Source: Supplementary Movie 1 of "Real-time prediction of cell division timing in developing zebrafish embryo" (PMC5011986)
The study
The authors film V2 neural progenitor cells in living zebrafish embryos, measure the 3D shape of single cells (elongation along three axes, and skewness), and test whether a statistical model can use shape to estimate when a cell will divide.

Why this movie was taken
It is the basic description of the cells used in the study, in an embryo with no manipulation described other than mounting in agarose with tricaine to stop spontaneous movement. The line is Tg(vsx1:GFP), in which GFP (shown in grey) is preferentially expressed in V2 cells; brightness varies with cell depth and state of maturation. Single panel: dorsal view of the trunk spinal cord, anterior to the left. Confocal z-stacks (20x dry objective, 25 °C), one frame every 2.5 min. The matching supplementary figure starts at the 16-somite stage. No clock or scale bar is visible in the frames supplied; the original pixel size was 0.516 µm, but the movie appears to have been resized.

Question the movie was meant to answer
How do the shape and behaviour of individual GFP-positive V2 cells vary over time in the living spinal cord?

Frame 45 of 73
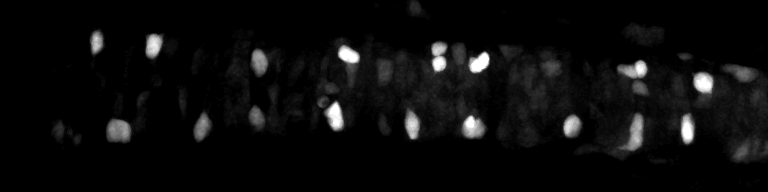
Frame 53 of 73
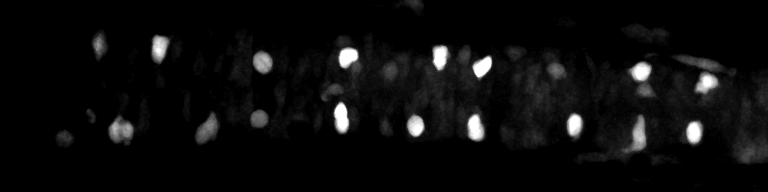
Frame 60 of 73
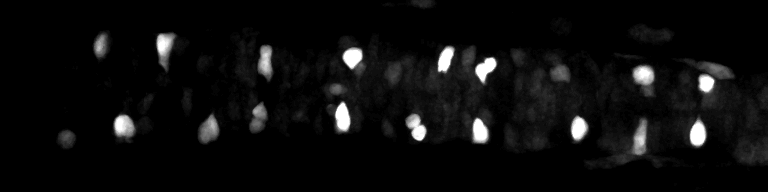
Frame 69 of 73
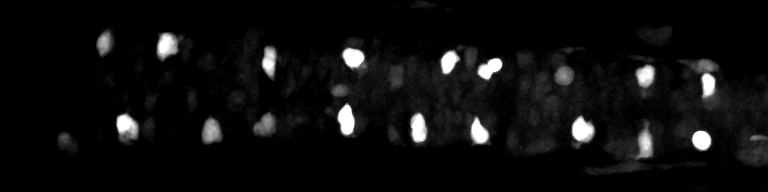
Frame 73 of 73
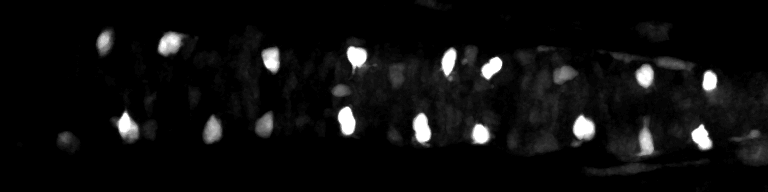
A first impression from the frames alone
A faint arc links a divided V2 pair to its dim neighbour, followed by a small GFP body at the neighbour's edge. At frames 68-69 a small faint body appears between the bright pair and the dim cell. At frame 70 a thin arc seems to run from the pair's posterior-lateral corner to the dim cell, and at frame 73 a small round body lies against the dim cell's anterior edge, with another beyond the pair's medial tip. A newly initiated axon or growth cone is the likeliest reading, since V2a interneurons are known to send descending ipsilateral axons. A contact protrusion or shed cytoplasmic fragment is also possible. If this is an axon, it starts about 75 minutes after the pair's cleavage.

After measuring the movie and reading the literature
New spinal neurons briefly poke at their surroundings
About an hour after dividing, one pair of newborn zebrafish spinal neurons shows tiny short-lived bumps and one faint thread beside a dim neighbour, most likely the brief probing already described before such neurons grow an axon, rather than the axon itself.

What cannot be tested comes first: this is one movie, a projection of one embryo, with the pair partly saturated. Depth, ownership of the faint signals and their fate after frame 73 are unknown.

V2 progenitors in the fish spinal cord divide once and give two neurons. The first reader saw a faint arc from one such pair to a dim neighbour, and small bodies, and preferred a new axon. The observation holds in that one pair. The cell splits at frame 42. A small body stands between pair and dim cell at frame 68, 65 minutes later; another lies at the lateral edge at 69; a faint band about 5 um long crosses the gap at 70 and is gone at 71. A body sits on the dim cell's edge at 72-73 and another at the pair's medial tip at 73. Signals rise from 0-21 to 35-91 grey levels, against 5-26 for the outside noise tail. Drift is below a pixel. The bridge is the weakest part: one frame, and an equal or higher connection level occurs at frame 43, just after cleavage.

The axon reading fits poorly. Nothing lengthens, and bodies turn up on different sides within minutes. Four of the 12 other divided pairs tracked show clear small processes in the same period by eye. A detector gives events in 7 of 91 cell-frames before division and 66 of 200 from 50 minutes after it; among saturated cells 4 of 48 and 58 of 166. This leans towards more activity after division, but 3 of 6 undivided cells also score, many hits are pointed cell tips, frames of one cell are not independent, and one divided pair shows none in frames 66-73.

The nearest published behaviour is the burst of small protrusions that zebrafish spinal neurons make before an axon: 5.8 um long, 17 minutes. An earlier study reports filopodia-rich cell bodies before axon formation and vsx1:GFP axons at the basal surface. Single bodies here are briefer than that mean; the whole episode, at least 12.5 minutes, is within its range.

The source paper follows cells only to division. Its text, Supplementary Figure 1 and Figures 1, 2, 3, 6 and 7 show no later behaviour. I conclude, at about 70%, that this is ordinary pre-axonal probing. What is left as new is only its timing in one pair and one apparent bridge. Original stacks, or a membrane label followed for longer, would decide.

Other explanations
1) New axon or growth cone (first reader), about 12%. For: vsx1 daughters extend axons rapidly, and a vsx1:GFP movie shows axons from 96 min of that movie, not from division. Against: 0 processes that persist or lengthen in the 6 frames; bodies move between lateral, anterior-edge and medial sites; published nascent axons average 14 um after 60 min and do not retract. The body of frames 72-73 persists to the last frame, so a start there is not excluded. 2) Start of the long basal protrusions, about 5%: direction along the basal edge fits; but they last 6.8 h and reach 43 um on average, and in vsx1 progenitors begin before mitosis. 3) Shed fragment or debris, about 5%: a round body fits, a band does not. 4) Protrusion of the dim cell, or an object at another depth, about 5%: not tested. 5) Imaging artefact, below 3%: contrast, sub-pixel drift and normal neighbours speak against it. A physical link or signalling contact is untested.

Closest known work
Nearest: PMC9638849 (opened): zebrafish spinal neurons make multiple small, transient pre-axonal protrusions before one axon; control non-axonal ones 17.2 min, 5.8 um long (40 protrusions, 10 cells); vsx1 daughters rapidly extend axons. Same: size, brief life, several sites. Differs: membrane label, mixed spinal neurons, timing relative to the axon rather than to division. PMC6584357 (opened): long basal protrusions, then filopodia-rich cell bodies before axon formation (23 of 27 cells); vsx1:GFP dorsal movie with axons. Same: cell type and surface. Differs: long protrusions far larger and lasting hours. PMC5356445 (opened): vsx1:GFP pairs grow two axons; examples show them hours after division. PMC7345741 and PMC7550624: reviews, search only. Left as new: only the timing, 65-78 min after cleavage at 25 C in one vsx1:GFP pair, and one single-frame apparent bridge; neither is a new kind of behaviour.

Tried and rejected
Whole-field count of small bodies rose from about 7-9 to 18-24 per frame, but brightness and saturation rise too, so it is not used. The per-cell detector was run to replace it: it finds the target, and event rates are higher after division even among saturated cells, but it also marks pointed cell tips, so it cannot give a clean count of protrusions; no significance test is claimed. First per-cell crops were off-centre and were redone. The dim-cell box maximum was contaminated by the neighbouring pair before about frame 68; only the late median is used. Motion or stitching at frame 70 was tested and rejected. My earlier statement that the undivided cell shows none holds for frames 66-71 only: the same cell gives detector events at its medial tip at frames 49, 50 and 60.

